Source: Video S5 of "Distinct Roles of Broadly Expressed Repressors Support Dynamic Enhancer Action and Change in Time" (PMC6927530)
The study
The authors film living early Drosophila embryos to test how two broadly expressed transcription factors, Suppressor of Hairless and Runt, affect the output of sog_Distal, an enhancer of the gene short gastrulation, by altering their binding sites in a reporter.

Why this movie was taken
It compares two reporters side by side: unmodified sog_Distal (left) and sog_D_add_run (right), in which a one-base change creates an additional consensus Runt site. Each drives MS2-yellow; maternally supplied MCP-GFP binds the MS2 RNA loops, so a green dot in a nucleus marks nascent reporter transcription. Red is Nucleoporin-RFP, marking the nuclear periphery. Stage labels run from nc13 to nc14c (nc, nuclear cycle). Confocal stacks of 26-30 planes were taken every 65-75 s, but this file has only about 10 frames, so its frame spacing is uncertain. No clock or scale bar is visible in the frames supplied; embryo orientation is not labelled.

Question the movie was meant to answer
How do the number, timing and position of transcription dots compare between the two reporters over these stages?

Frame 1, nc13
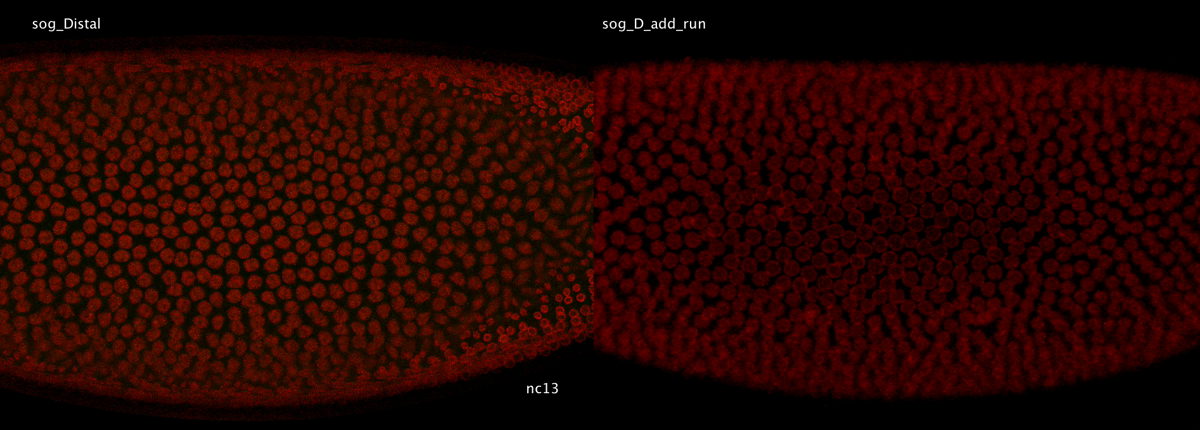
These are two syncytial Drosophila embryos, in which thousands of nuclei share one cytoplasm just beneath the surface and divide nearly in unison before cell membranes enclose them in nc14. Fate along the dorsoventral axis is set by a nuclear gradient of Dorsal, highest ventrally. From other work, Dorsal and Zelda activate sog in broad lateral domains, Snail excludes it from the presumptive mesoderm, and Sog protein then shapes BMP signalling. Here sog_Distal drives MS2 RNA, so MCP-GFP should gather into a dot wherever polymerases are making reporter transcripts. The added Runt site tests whether more Runt binding changes when, where or in how many nuclei the enhancer fires.

Neither embryo shows convincing transcription foci. In the sog_Distal embryo the likeliest cause is mitosis: Nucleoporin-RFP fills most nuclei instead of outlining them, as when pores partly disassemble, while nuclei near one end are already small, bright rings, probably newborn daughters behind a mitotic wave. In other sog_Distal embryos the enhancer is active from nc10 (PMC7417190), so silence here need not mean it has not yet fired. The sog_D_add_run nuclei are round, and many in the middle still have a rim, so they are probably a little earlier in the cycle; their lack of dots is less easily blamed on mitosis. This embryo's MCP-GFP background is almost black, so weak foci could be lost and dot brightness cannot be compared directly.

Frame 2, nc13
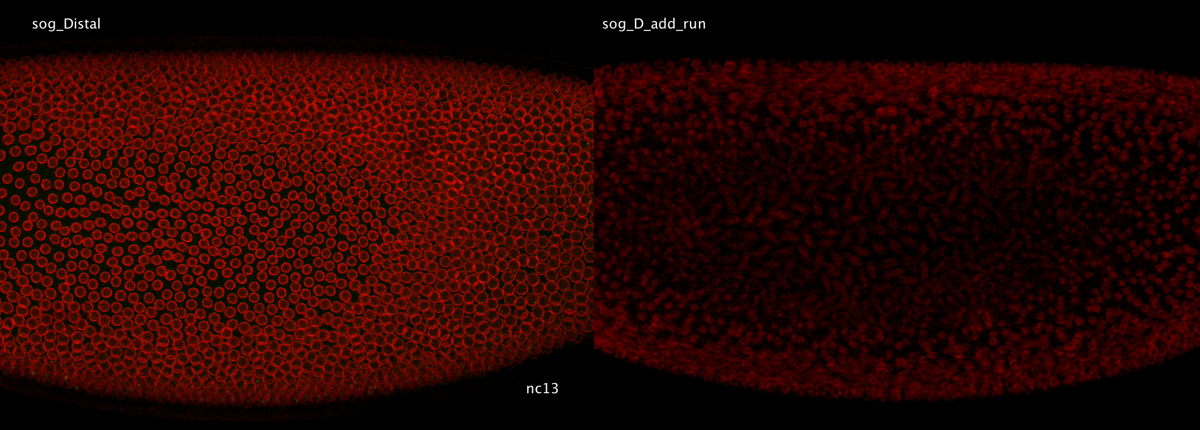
The nuclei of the sog_Distal embryo have just divided. They are now far more crowded, and each is outlined by a sharp Nucleoporin-RFP rim where the previous frame showed filled blobs, which supports the mitotic reading. Nuclei at the end where small rings first appeared are now the largest, while those farther away are still small, as expected if a mitotic wave swept inward and the first daughters to form have had longest to swell.

The sog_Distal enhancer is already restarting where division finished first. A few dozen faint but distinct MCP-GFP dots lie near that end and along one flank, while the younger, smaller nuclei of the middle have almost none. This fits transcription shutting off in mitosis and resuming after a short delay, so that it follows the wave across the embryo; Dorsal input could also favour that flank. Despite the nc13 label, the crowding suggests this embryo is entering nc14.

The sog_D_add_run embryo lags: many of its nuclei are elongated, irregular or closely paired, probably in late division, and no clear foci stand out. The embryos are out of step, so the reporters cannot yet be compared.

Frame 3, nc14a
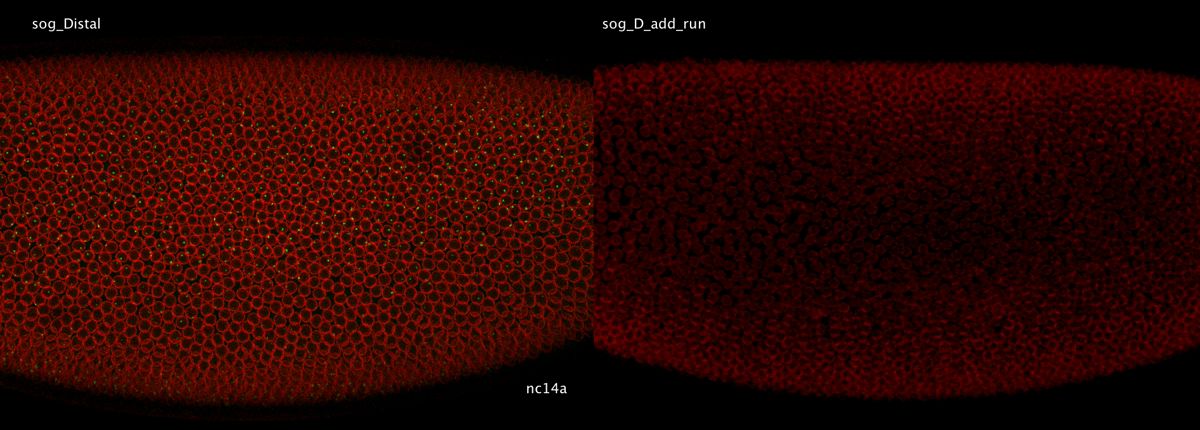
The sog_Distal enhancer has switched on: many hundreds of nuclei now carry an MCP-GFP dot, usually one each. Polymerases have therefore loaded onto the reporter and transcribed far enough into MS2 for RNA loops to accumulate. The nuclei have swollen to a nearly uniform size at much the same density, so no division intervened and the dots mark transcription restarting after mitosis. Active nuclei form a broad band along the embryo. Beyond it lies a strip with only scattered, mostly faint dots, and then a second line of active nuclei appears along the far flank. Two active domains around a quieter strip are what a ventrolateral view of sog would give, so the strip is probably presumptive mesoderm, where Snail is known to repress this enhancer (PMC7417190). Snail itself is not imaged. Neighbours without a dot may be between bursts or not yet started.

The sog_D_add_run embryo still shows no convincing dots. Its nuclei are small, newly formed rings with dark gaps between them, and probably are still rebuilding after division. Its silence could reflect Runt repression, but developmental lag and weaker signal explain it equally well so far.

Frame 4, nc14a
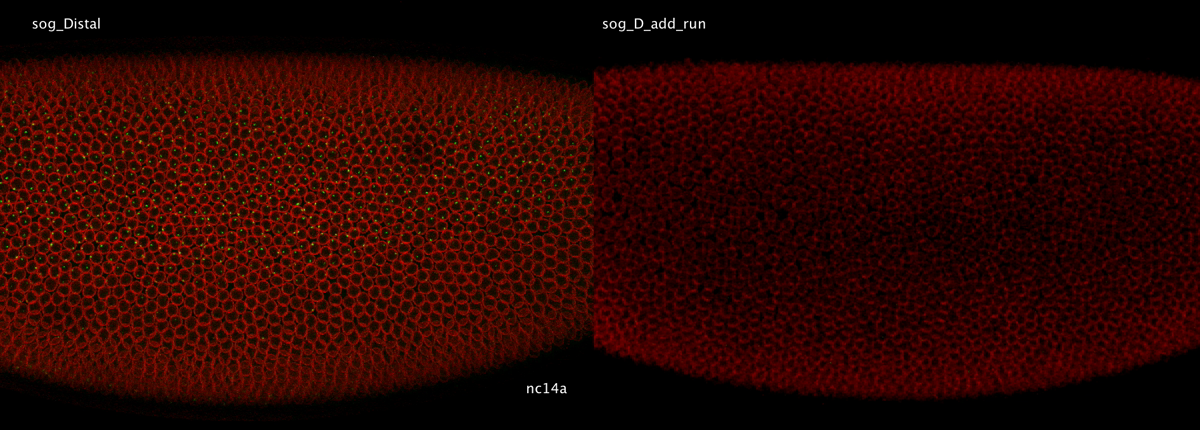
The sog_Distal enhancer is now firing harder in its lateral band while the neighbouring strip is cleared. Dots in the trunk are brighter and more numerous, but the faint dots scattered through the quieter strip have mostly gone, the second line along the far flank has faded, and the band's edge facing the strip has drawn back by one or two nuclear rows. Nuclei in the strip remain clearly outlined, so they have probably been repressed rather than lost from view. In other work, endogenous sog is transcribed across the presumptive mesoderm in nc13 and then progressively repressed there in nc14 as Snail rises (PMC11993255); this clearing fits that sequence, although Snail is not visible here. Strong curvature at the far flank could also help to hide dots there.

The sog_D_add_run nuclei have settled into interphase: the small rings of the previous frame have grown and closed most of the gaps, as imported protein and decondensing chromatin swell them. Division therefore no longer blocks transcription, yet only a few specks appear, no more than before. Mitotic lag is now a weaker explanation for the silence, though not excluded. Extra Runt repression, weaker signal or a different dorsoventral view could each contribute.

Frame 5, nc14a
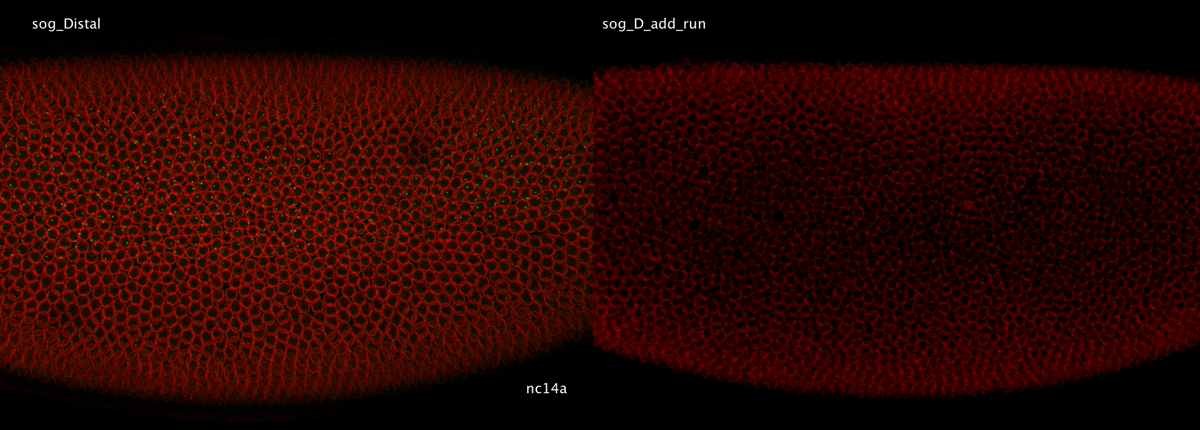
The sog_Distal enhancer is easing off after its strong post-mitotic start, and its domain is sharpening. MCP-GFP dots are fewer and dimmer. The edge facing the silent strip has drawn in by another two or three nuclear rows and is now abrupt, with the strip and the far flank almost empty, as expected if the presumptive mesoderm is being shut off. A gap has also begun to open between the trunk and a cluster of active nuclei near one end, where dots have fallen much faster than on either side. Nuclei in the gap are as crisply outlined as their neighbours, so inputs patterned along the embryo's length probably lower firing there. Across the band, a synchronous post-mitotic start breaking up into independent bursts, or repressor input possibly including Runt, could explain the weaker signal. Nucleoporin-RFP has barely dimmed, which argues against general loss of focus.

The sog_D_add_run nuclei have become cleaner, rounder rings, well into interphase, yet only a few specks near the noise level appear, mostly toward one flank. At a similar stage of nuclear recovery sog_Distal soon showed many dots, so mitotic lag now explains the silence less well. That fits stronger Runt repression, but the weaker signal and unknown dorsoventral view prevent a firm conclusion.

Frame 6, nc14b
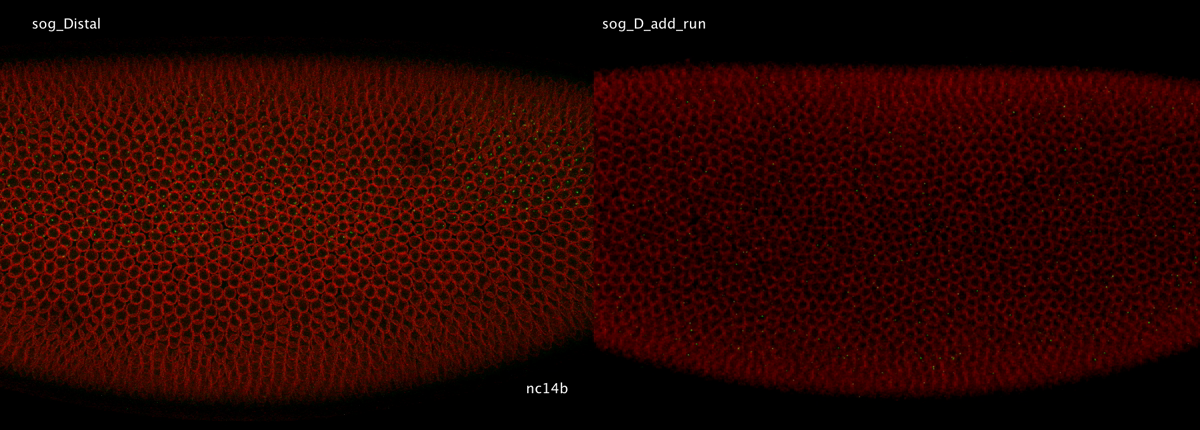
The sog_D_add_run enhancer has now begun to fire. Some 250 MCP-GFP dots have appeared where there were almost none, while nuclear density is unchanged, so no division triggered this. The earlier silence is therefore better read as a delayed start or loading below detection than as a complete block. The dots also show that this embryo's MS2/MCP-GFP system works, though weak foci could still be missed against its dark background. Active nuclei are scattered over the visible surface, somewhat denser toward one flank, without a sharply bounded band. Extra Runt binding could make each nucleus less likely to start, with activators only now overcoming it. Alternatively Runt's own effect may be changing: studies of Runt-site and Opa-site mutants suggest that it shifts from repressing to activating sog_Distal during nc14 (PMC7417190). Embryo-to-embryo timing and orientation remain possible.

The sog_Distal enhancer keeps easing off in the trunk, where dots are fewer and dimmer, and the gap beside the end cluster deepens, while the cluster itself declines less. The edge facing the silent strip has stopped moving, but on the opposite side the outermost nuclei have begun to fall silent, so the band is starting to narrow from there.

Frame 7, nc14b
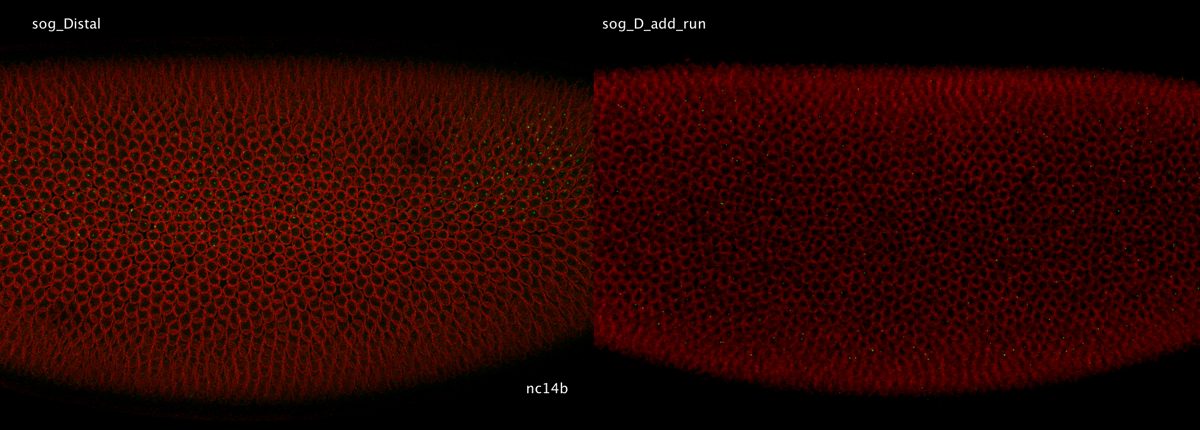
The sog_Distal enhancer is still declining, but it has not shut down along the trunk. Dots there are fewer and fainter, yet a broad population of nuclei remains active, in addition to the dense cluster near one end; the sparse gap between them persists. The sharp edge facing the silent strip has hardly moved, whereas the opposite edge has retreated by another row or more, so the band is narrowing from one side. If the silent strip is presumptive mesoderm, the retreating side is dorsal, where Dorsal is lowest and repressors such as Su(H) may act. Nuclei on that flank are seen more edge-on, which could exaggerate the retreat. Separate inputs therefore probably hold the ventral limit, trim the other side and lower firing in the gap.

The sog_D_add_run enhancer remains weakly active, with slightly fewer dots than before. They keep the same distribution, spread across the surface and modestly denser toward one flank, so its first firing was not a single transient pulse. Low output still fits stronger repression, but orientation and weaker signal matter too.

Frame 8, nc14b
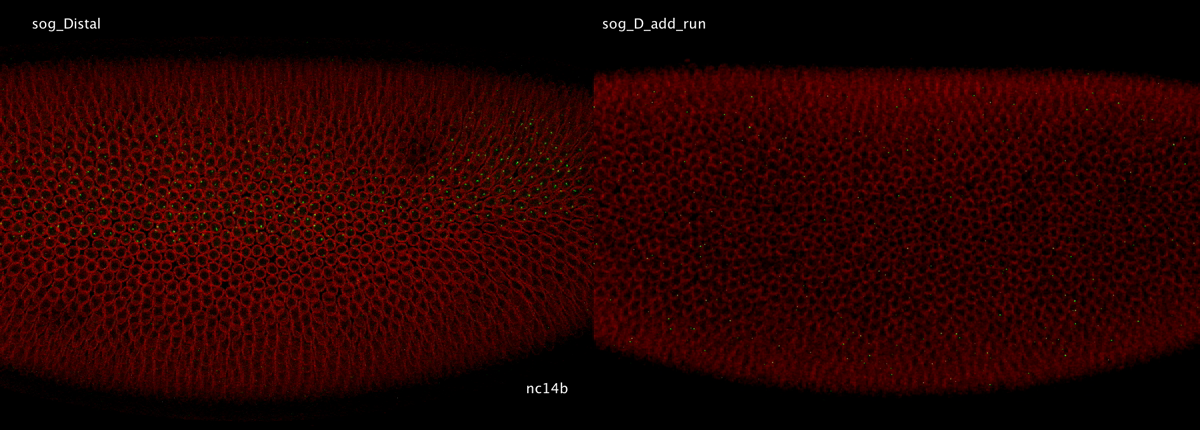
The sog_Distal enhancer remains active in the same narrowed pattern, with any rise in firing modest. Dots look clearer, and somewhat more pass detection in the trunk, in the gap and in the end cluster alike. However, the diffuse MCP-GFP background falls abruptly to less than half in the same frame, so a change in imaging or display probably contributes to the clearer dots, and a burst of new transcription cannot be inferred from this frame alone. The spatial pattern is the safer evidence: the sharp edge facing the silent strip stays in place, the strip remains silent, and a sparser gap still separates the trunk from the end cluster. The inputs that set these limits have therefore held steady through this interval even if burst strength varied.

The sog_D_add_run enhancer fires in about as many nuclei as before, but its dots are somewhat brighter, so more polymerases may be loaded at each active locus. Active nuclei remain scattered over the surface and along both flanks, without a matching band. Extra Runt binding may limit how many nuclei fire, but orientation and weaker signal still complicate the comparison.

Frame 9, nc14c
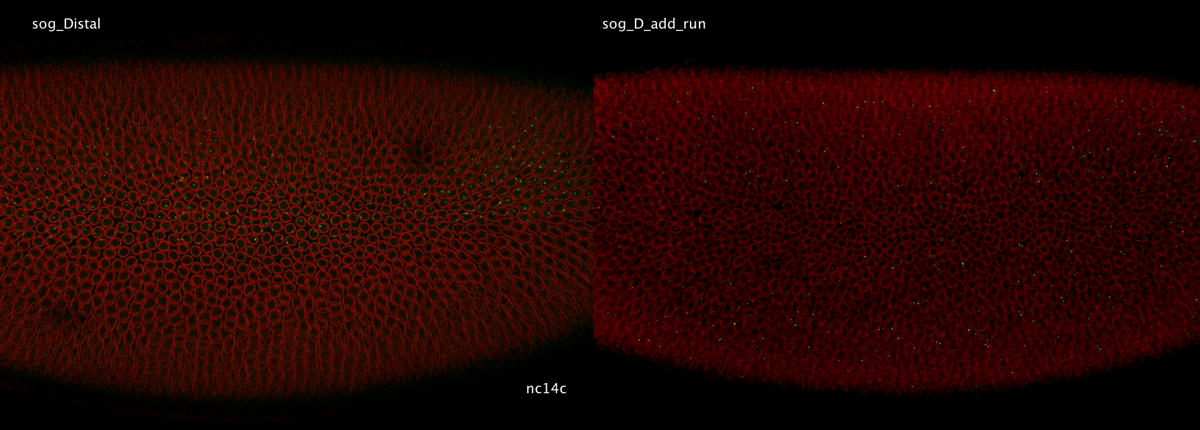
The two enhancers are moving in opposite directions. sog_Distal continues its slow decline: compared with the earlier nc14b frame that had the same MCP-GFP background, it has fewer active nuclei in both trunk and end cluster. The band is narrowing mainly from the flank opposite the silent strip, where another row or so has gone quiet, while the sharp edge facing the strip has stayed put. Nuclei keep visible rims and similar density, which argues against division. Falling Dorsal input or growing repression on the retreating, probably dorsal, side could shut off its outermost nuclei first, although those nuclei are also harder to resolve at the curved flank.

The sog_D_add_run enhancer instead fires in about half as many nuclei again, with clearer dots scattered across the surface and along both flanks, still without a distinct band. The added Runt site may mainly delay activation, with other nuclei now catching up. Or Runt's effect may have changed, since work on this enhancer suggests that Runt switches from repressor to activator and that late expression, from nc14c, needs its site (PMC7417190). A slower embryo or a different dorsoventral view remains possible.

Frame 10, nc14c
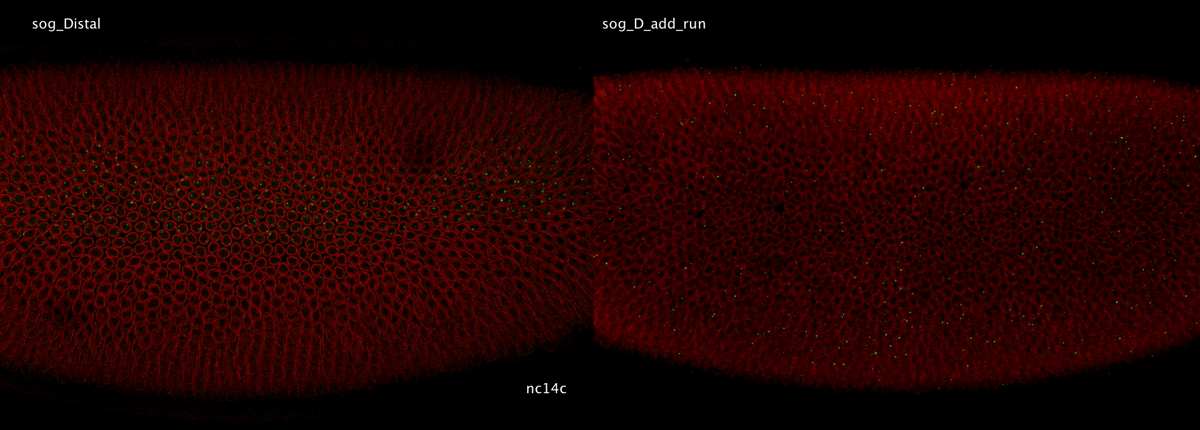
The sog_Distal enhancer has not rebounded: about as many nuclei carry an MCP-GFP dot as in the previous frame. The dots look crisper because the diffuse background has dropped again, and compared with the nc14b frame of equally low background, trunk and end cluster have each lost roughly a third of their dots. The domain has become a narrow lateral stripe, in the trunk about half as wide as at the start of nc14a. It ends within about a nuclear row or two of the silent strip, where nuclei are still well outlined, which fits a steep repressor threshold such as Snail at the mesoderm border. The end cluster has also thinned from its outer side, so it now lines up more nearly with the trunk stripe.

The sog_D_add_run enhancer fires in more nuclei still, with the gain along both flanks and not in the middle. This hints at two lateral domains around a quieter midline, as a ventral or dorsal view would give. Detected dot numbers now match those of sog_Distal, so the added Runt site no longer holds output down at this stage; it may even support it if Runt has become an activator. The views and signal levels may differ, so equal counts do not prove equal output.

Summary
Syncytial nuclei read dorsoventral activators and repressors through sog_Distal, and MCP-GFP dots mark loci carrying nascent reporter RNA. In nc13 neither embryo showed convincing foci at first, and nuclei then divided, slightly out of step between embryos. sog_Distal restarted where division finished first, near one end and along one flank. Early in nc14a it fired in many hundreds of nuclei, in a broad band and along the far flank, with a quieter strip between. During nc14a the strip cleared and the band's edge beside it sharpened, as expected if Snail silences the presumptive mesoderm. From late nc14a to nc14c sog_Distal gradually declined, lost nuclei from the opposite flank and developed a gap between trunk and an end cluster, leaving a narrow stripe. sog_D_add_run nuclei rounded up in nc14a but gave only specks near noise. They began firing at nc14b and gained activity through nc14c, mostly on both flanks by the end. Apparent late surges in sog_Distal coincide with drops in background and are not reliable. Runt repression fits the mutant's late start, but neither Runt nor Snail was visible.

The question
The movie answers partly. Number: sog_Distal shows roughly 500 to 770 clear dots in nc14a, falling to about 250 by the end, whereas sog_D_add_run is nearly silent in nc14a and reaches a similar detected number by nc14c. Timing: sog_Distal begins as its nuclei finish division, but clear sog_D_add_run dots appear only in nc14b. That delay spans all the nc14a frames, and each nc14 stage lasts about 12 min in related work (PMC7417190); it is longer than the visible mitotic lag readily explains. Position: sog_Distal narrows to a stripe with one sharp, stable edge and an end cluster; sog_D_add_run dots are scattered, modestly denser on one flank at first and later favouring both. One embryo each, unequal signal, possibly different views and uncertain frame spacing prevent firm conclusions about amount or domain shape.

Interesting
First, the sog_Distal domain narrows in two steps: its edge beside the silent strip draws in by about four nuclear rows during nc14a and then stops, while the opposite edge retreats from late nc14a onward. Different repressors, perhaps Snail on one side and falling Dorsal or Su(H) input on the other, may act at different times. I am fairly sure of the first step; steep viewing of the flank may exaggerate the second. Imaging Snail and Dorsal, and mutating Snail or Su(H) sites, would test this.

Second, a gap opens late in nc14a between the trunk and an end cluster and persists, though nuclei there stay crisp. Inputs patterned along the embryo's length may lower firing locally. I am fairly sure of the gap, not its cause. Tracking nuclei through full stacks, with Runt imaged or removed, would test it.

Third, sog_D_add_run rises while sog_Distal falls. Related mutants suggest that Runt switches from repressor to activator of this enhancer in nc14, with Opa perhaps helping (PMC7417190), which would fit. I am fairly sure of the rise, but not of the mechanism. Aligning several embryos to mitosis and depleting Runt or Opa at chosen stages would separate this from developmental lag.

